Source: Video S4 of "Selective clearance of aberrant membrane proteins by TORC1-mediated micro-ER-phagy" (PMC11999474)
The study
The authors use budding yeast to ask how misfolded or excess membrane proteins of the endoplasmic reticulum (ER) are handled during normal growth and under stress, including nutritional stress mimicked by the drug rapamycin.

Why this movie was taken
To follow one cell closely in 3D. If it is Video S4, the cell is a doa10Δ atg1Δ mutant (lacking an ER ubiquitin ligase and a core macro-autophagy protein), about 30 min after 200 nM rapamycin. Green is Deg1-Vma12-GFP, a misfolded ER membrane protein that accumulates in this mutant. Magenta is the vacuole (yeast lysosome), its membrane stained with FM4-64. 3D reconstructions from confocal z stacks, taken every 5 s, are shown at selected time points, with and without green, so playback is not simple real time. No clock is printed. Scale bar 2 µm.

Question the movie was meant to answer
Where is the green protein relative to the vacuole, and do its position or the vacuole's shape change over time?

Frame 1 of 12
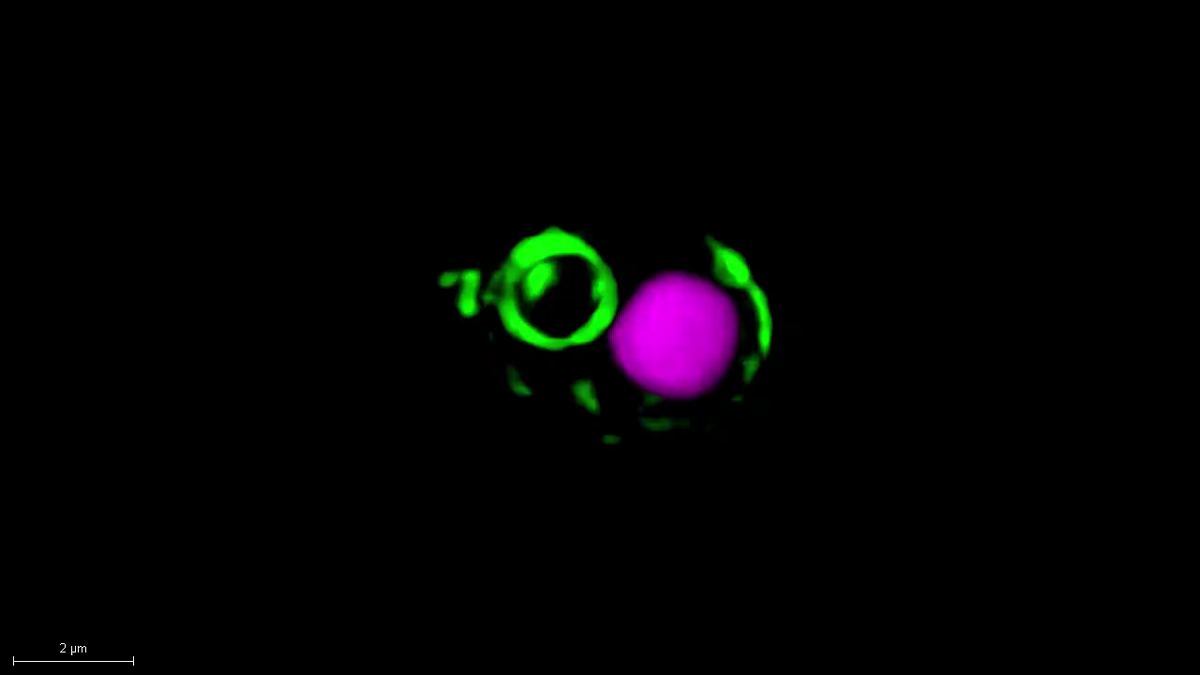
The budding yeast ER carries the misfolded membrane protein Deg1-Vma12-GFP, which outlines its two main domains here: the nuclear envelope, a nearly closed ring about 2 µm across, and the cortical ER, the strands and patches lying farther out, toward the cell edge. Normally, the ubiquitin ligase Doa10 marks such a protein for proteasomal destruction. If this is the doa10Δ atg1Δ cell, that route is lost and the substrate accumulates, while loss of Atg1 blocks macroautophagy. Rapamycin inhibits TORC1, mimicking starvation; in other yeast work this also induces microautophagy, in which the vacuole membrane itself folds around cargo (PMC7542719). The movie can therefore test whether ER reaches the vacuole without autophagosomes.

At this point the vacuole is a single rounded compartment of about 2 µm, with no visible indentation and no GFP resolved inside, although its opaque rendering could hide internal signal. It tapers slightly where it meets the nuclear envelope, perhaps at a nucleus–vacuole junction. Classical piecemeal nuclear microautophagy at that contact is reported to need the Atg1 complex (PMC13084708), so in an atg1Δ cell any uptake would more likely resemble the ER microautophagy that runs without the core autophagy machinery (PMC4163648). The envelope is uneven, with a thickened arc and a bright spot within its outline. That spot could be concentrated substrate, a membrane fold, or envelope at another depth; a still view cannot distinguish these.

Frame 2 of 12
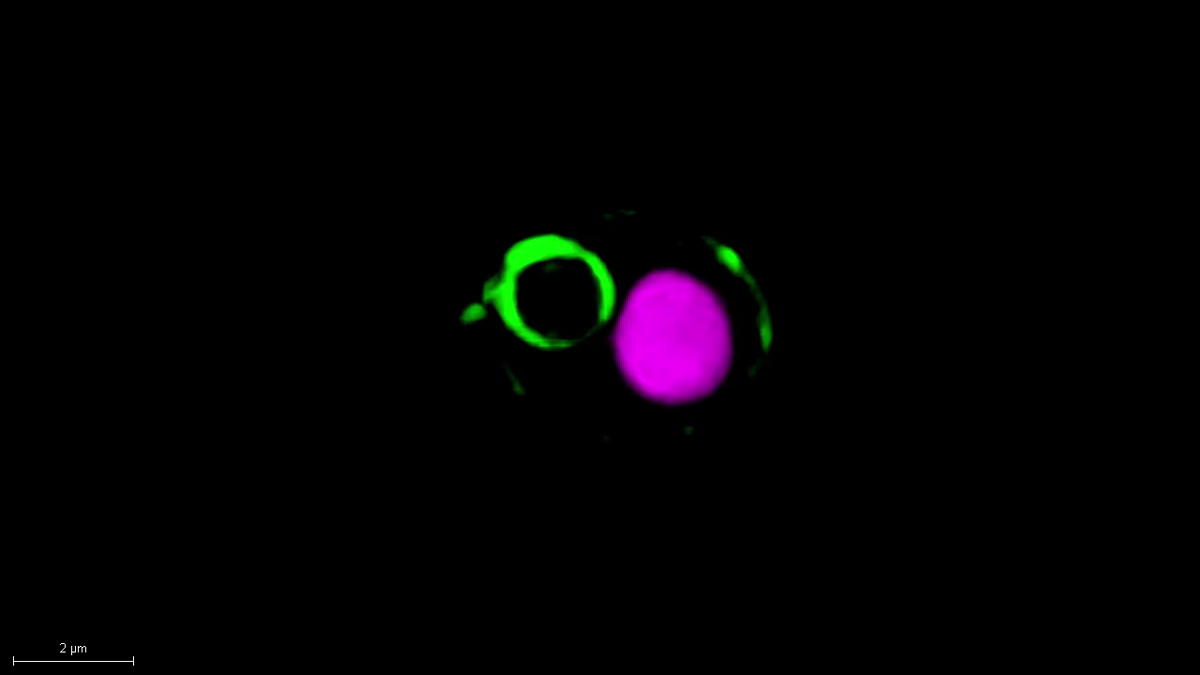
The ER keeps its basic layout while its finer parts rearrange, and the vacuole still shows no sign of engulfing it. Deg1-Vma12-GFP remains in the nuclear envelope and in the cortical strand beyond the vacuole, and none is visible inside the vacuole. The envelope's thickened arc persists, so it is probably a real local excess of membrane or substrate. The bright spot inside the ring has almost gone, which fits a mobile fold or envelope at another depth better than a fixed aggregate. The hooked ER strand on the side away from the vacuole is now a short piece near the envelope, probably through tubule movement or retraction.

Many cortical patches dim together, more likely from bleaching or the rendering threshold than from degradation. The same loss may explain the faint stretch of envelope facing the vacuole, though local exclusion of substrate at a contact is possible. The vacuole has become more oval, with only a slight point toward the nucleus, so its membrane is deformable but shows no inward pocket.

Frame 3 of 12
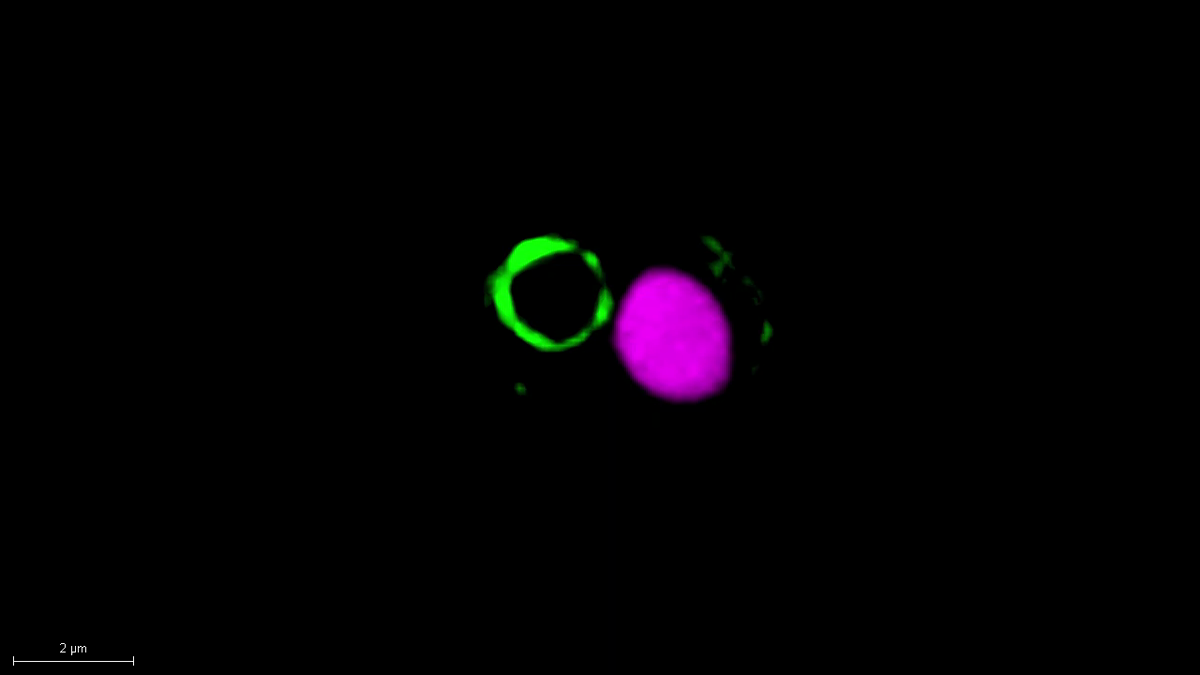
The nuclear envelope keeps its shape and place beside the vacuole, while Deg1-Vma12-GFP becomes patchier along it. The stretch that was faint last time has filled in, and new thin points have opened higher on the vacuole-facing side. Such shifting gaps argue against stable exclusion of substrate at a nucleus–vacuole contact. They fit substrate diffusing within a continuous membrane, or weak signal crossing the rendering threshold, better than real breaks in the envelope. The thickened arc persists, while the spot inside the ring is now gone.

The ER piece and its stalk on the side away from the vacuole have largely disappeared, and the cortical strand has broken into dim fragments. Tubule movement may contribute, but loss in so many places at once points mainly to bleaching or thresholding; no GFP is seen entering the vacuole.

The vacuole is slightly more elongated and angular but convex throughout, so its membrane is flexing without any visible engulfment.

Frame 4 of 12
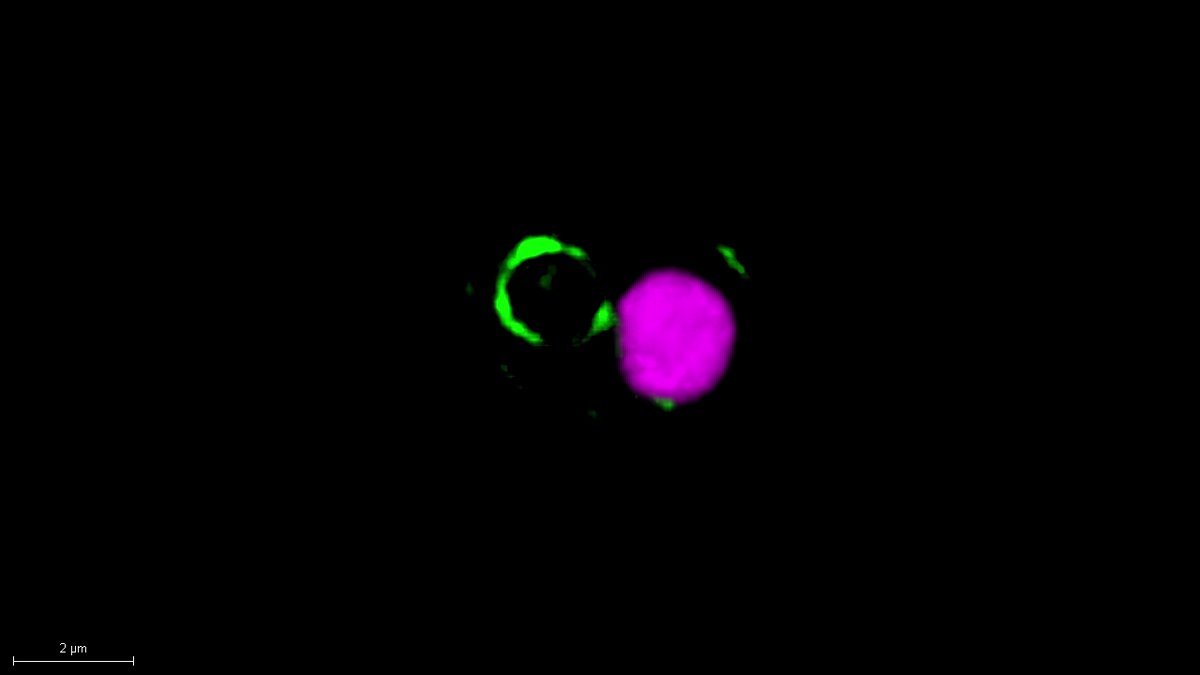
Deg1-Vma12-GFP now appears directly against the vacuole in two places. The envelope's vacuole-facing side has drawn into a small wedge that meets the vacuole, with a faint film of GFP continuing along the vacuole's edge, and a separate patch lies on the vacuole surface well away from the nucleus. The wedge could be ER membrane held at a nucleus–vacuole junction, and the patch a piece of peripheral ER touching the vacuole or the start of microautophagic capture. Both lie at the edge, with no pocket around them, so this shows apposition at most, not uptake.

Elsewhere the envelope signal thins and opens wide gaps beside the wedge, probably substrate falling below the display threshold rather than membrane rupture. The thickened arc persists but is shorter. Dim patches return inside the ring, favouring envelope at another depth, and part of the cortical strand is bright again, so bleaching alone cannot explain its earlier fading. The vacuole is less elongated, so that change was a reversible flexing, but its nucleus-facing side, which had pointed toward the nucleus, is now flattened beside the wedge, so its membrane is deforming locally at the contact.

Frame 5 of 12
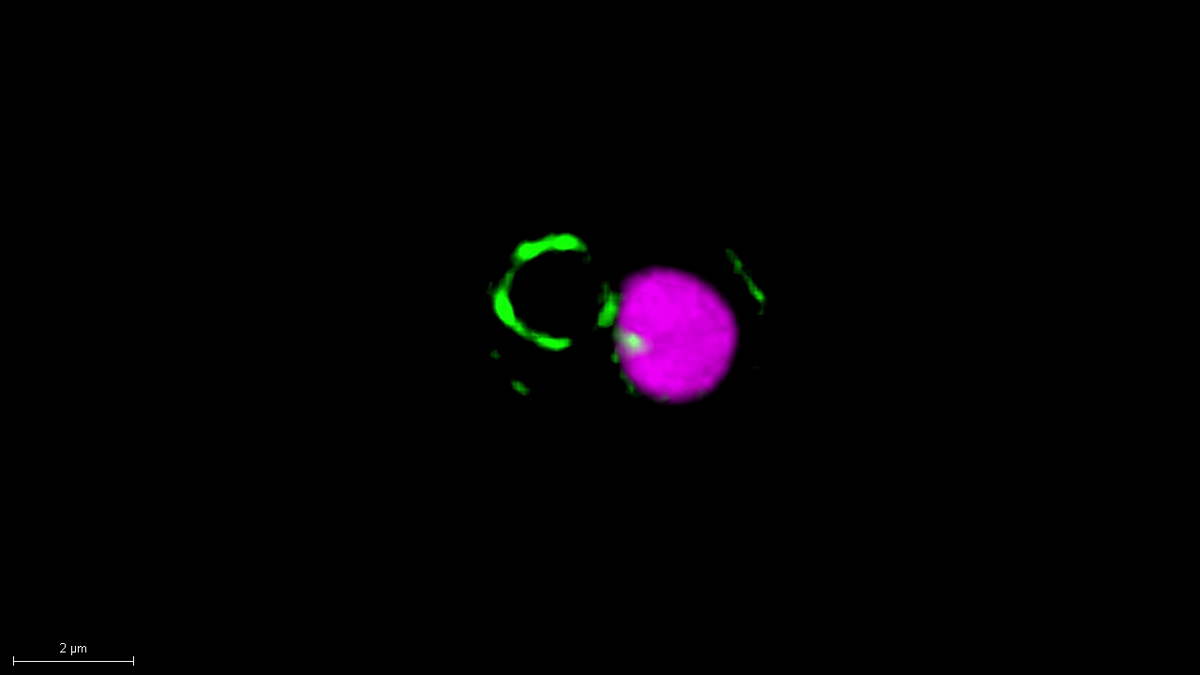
Deg1-Vma12-GFP now overlaps the vacuole itself. A compact bright spot about 0.3 µm across, with a hazy rim, has appeared just inside the vacuole's outline, on the side facing the nucleus and next to the wedge at the contact. It could be ER captured in an inward fold of the vacuole membrane, the first sign consistent with microautophagy, or ER lying over the vacuole's near surface. The smooth outline shows no pocket or neck, and this projection cannot separate the two; persistence or movement deeper would favour uptake.

The wedge still abuts the vacuole but now looks isolated from the open envelope, and small GFP fragments line the vacuole edge below it. These are probably ER still connected through membrane too dim to display, so pinching-off is not established. The earlier patch far from the nucleus has nearly gone, which argues against stable capture there. The envelope's thickened arc has split into two, suggesting substrate or membrane is redistributing. The vacuole keeps its flattened nucleus-facing side and now bulges above it, toward the wedge.

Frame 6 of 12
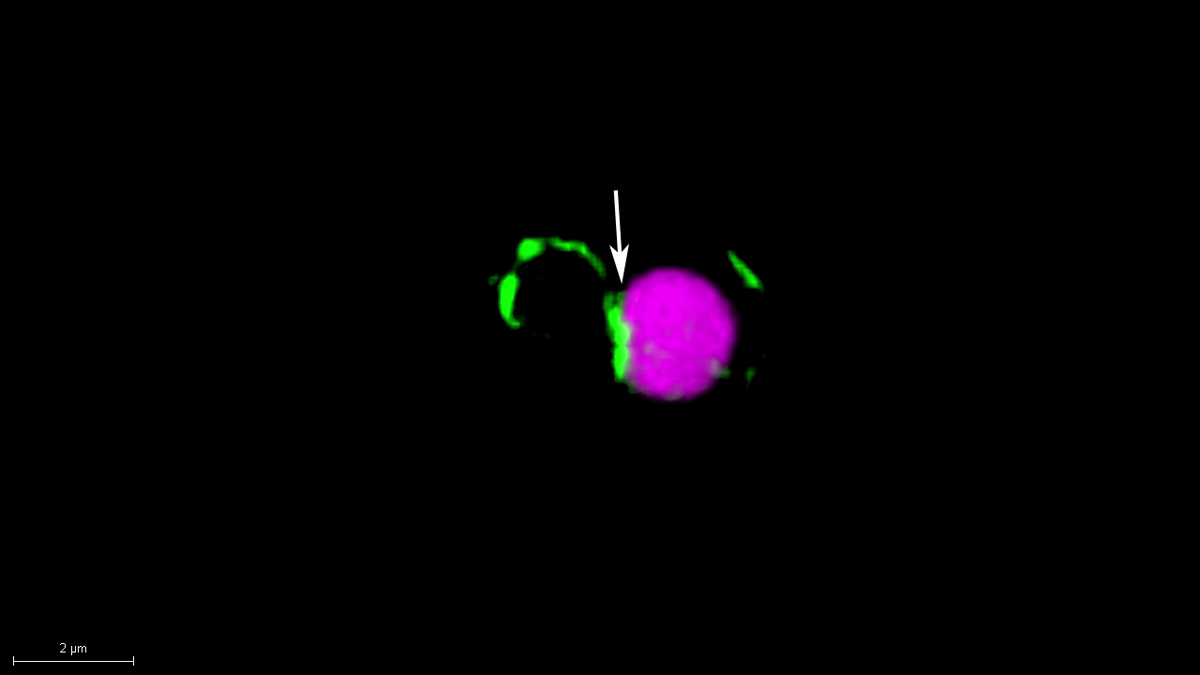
Deg1-Vma12-GFP-bearing ER now lies along the vacuole as a nearly continuous band about 1.5 µm long, where there had been a wedge and scattered fragments. The authors' arrow points to its upper end. The band runs past the nuclear envelope's outline, so it probably includes an ER extension spread along the vacuole, not just envelope at a nucleus–vacuole junction. Spreading contact could precede microautophagy, but the band stays at the vacuole's edge, which is flattened there with no clear pocket.

The compact spot over the vacuole is no longer distinct; faint mottling now spreads over the vacuole's lower half, with a brighter patch at the far rim. The spot did not persist or visibly move deeper, which weakens the uptake reading; ER lying over the near surface and then shifting into the band is more likely, though signal hidden inside remains possible. The mottling may be no more than low-level background becoming visible.

The envelope's lower arc has nearly vanished while its upper arc extends toward the contact. Part of the lower arc is still faintly visible in the authors' companion view of this time point, so at least some of the loss is a display effect; transfer into the band is not shown.

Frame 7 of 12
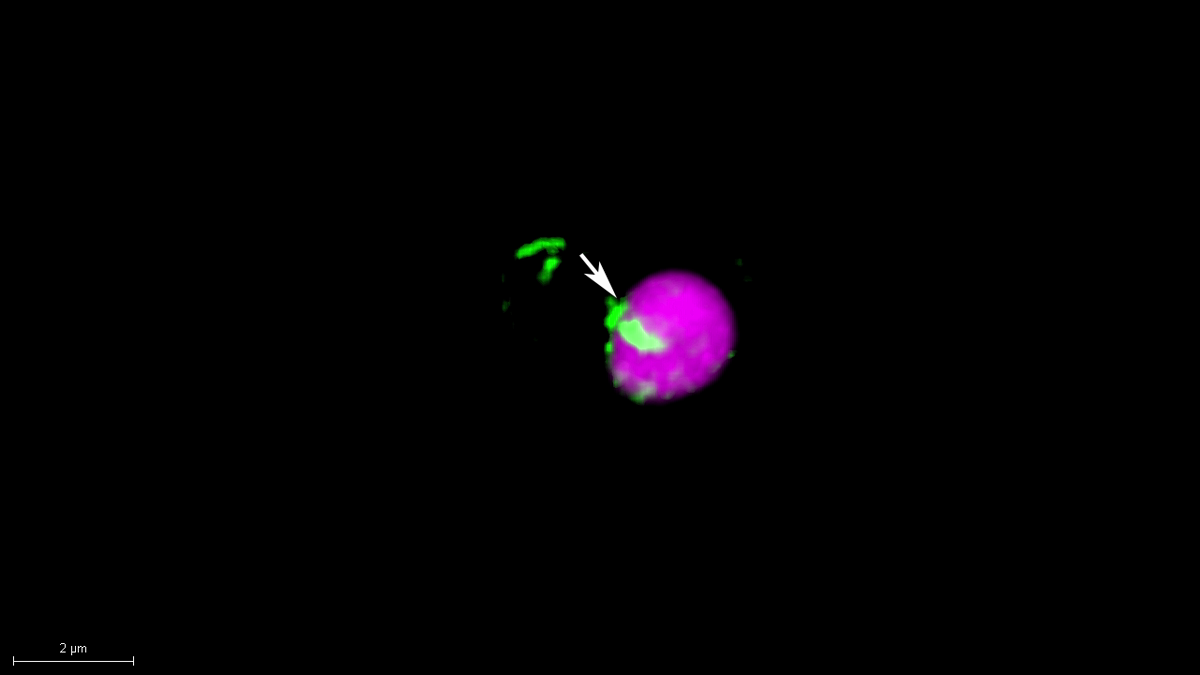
Deg1-Vma12-GFP-bearing ER now extends from the contact site well over, or into, the vacuole. A bright tongue about 0.8 µm long starts beside the arrowed contact and reaches over a third of the way across the vacuole, while the band along the edge has shrunk to a short piece and a few dots. Part of that ER has probably shifted inward from the edge, as microautophagic capture would require. This revives the uptake reading I weakened last time, since signal has returned near the earlier spot, larger and brighter. The authors' tilted, sectioned view of this time point places the tongue part of the way into the displayed depth, shallower than the band at the edge. That would suit a captured fold, but also ER lying on the vacuole's curved flank, and no pocket or neck is resolved.

The vacuole's outline has shifted around the contact: it bulges where it had been flattened, and a flat facet, at most very slightly notched, now sits right beside the arrowed site. The nuclear envelope is reduced to two short pieces and the cortical strand is nearly gone. The companion view still shows the envelope as a faint, nearly complete ring about 4 s after the previous time point, so its loss here is largely a matter of display, not wholesale ER transfer.

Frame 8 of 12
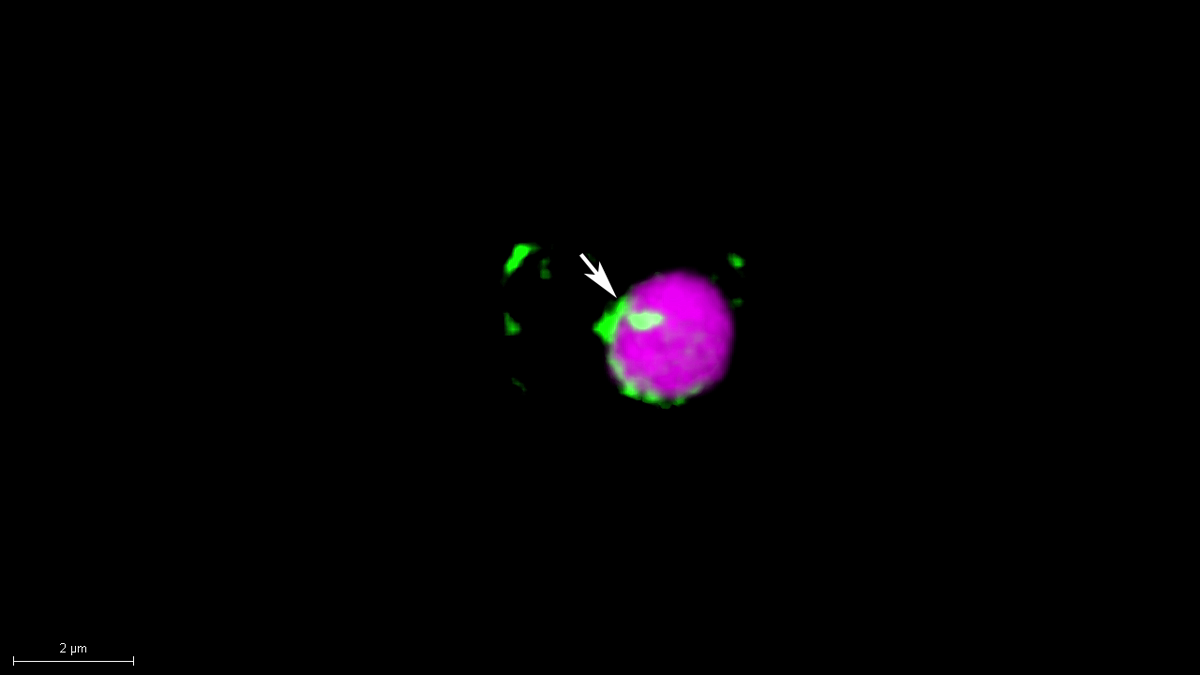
Deg1-Vma12-GFP stays over or inside the vacuole beside the arrowed contact, but as a compact oval about 0.6 µm long instead of a tongue. This persistence modestly strengthens the uptake reading. The oval's inner end has not gone farther across the vacuole, and its outer end has drawn slightly away from the edge. ER captured in an inward fold could round up this way, but so could a tubule shifting over the near flank; the authors' tilted view gives it about the same intermediate depth as the tongue, so it has not clearly sunk deeper. A faint haze still bridges the narrow gap to the edge, so scission is not shown.

Outside the vacuole, ER has regrouped into a thick wedge pointing toward the nucleus, perhaps under tension between the two organelles. GFP fragments also line the vacuole's edge for nearly 2 µm below it; in the companion view they belong to a continuous, deeper-lying band along the vacuole's lower edge. The vacuole's edge stays flat beside the arrowed site, with no resolved pocket.

Parts of the far nuclear envelope and cortical ER are visible again, which supports fluctuating display rather than wholesale ER transfer.

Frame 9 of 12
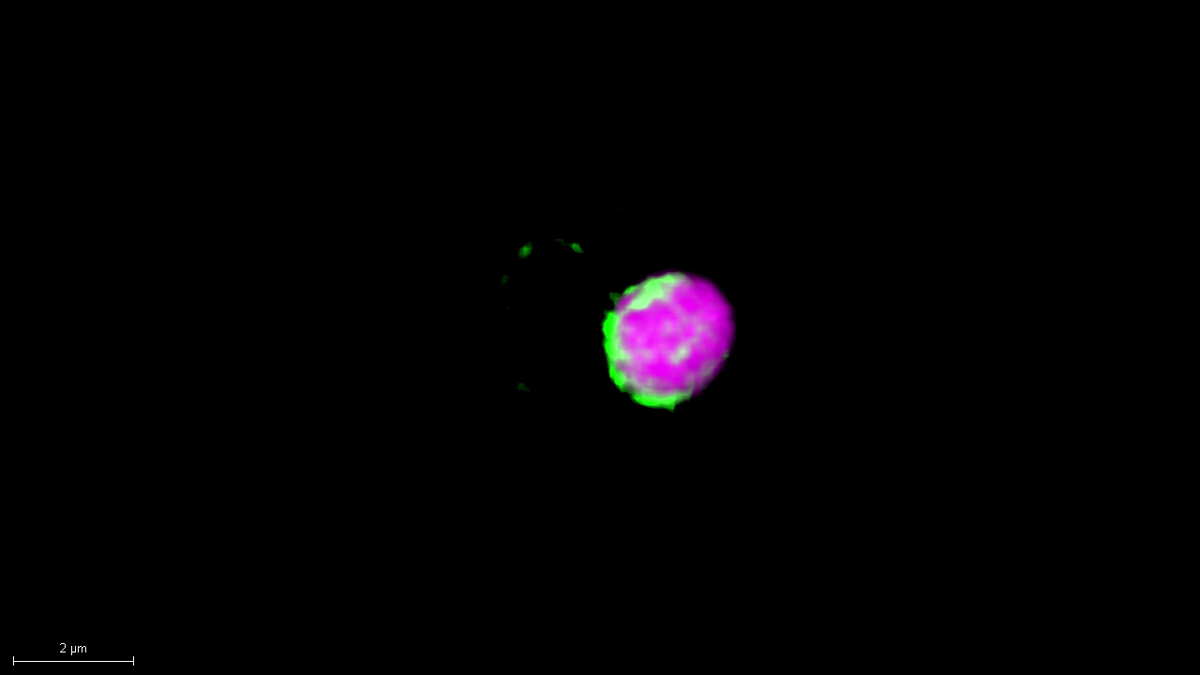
Deg1-Vma12-GFP signal now cups more than half of the vacuole's rim. The separate fragments along its nucleus-facing side have become a thick, ragged crescent more than 3 µm long, with a thin point near the earlier contact. Most of the crescent lies just outside the vacuole's rim, so it could be ER spread over the surface rather than ER inside it. However, mottled GFP signal now also covers most of the vacuole, far more than before, and crescent and mottling together make a disc of the vacuole's own diameter, about 2.1 µm, lying some 0.2 µm toward the nucleus and leaving the far rim bare. A weak whole-vacuole signal, such as dye bleed-through, background or substrate on the vacuole, seen with a small offset between channels, would look the same. Wider ER contact is therefore possible here, but not secure.

The compact oval is no longer a separate body. In its place, a broader patch lies farther up and merges with signal at the vacuole's edge. This weakens the uptake reading I favoured last time, since a sheet sliding over the near face explains it more simply, though a captured piece could also move.

A small spot stands out from the mottling near the vacuole's middle: ER on the near face, internal GFP or background are all possible. The vacuole has no resolved pocket. The remaining nuclear envelope has dimmed to specks, but fluctuating display means transfer into the crescent is unproven.

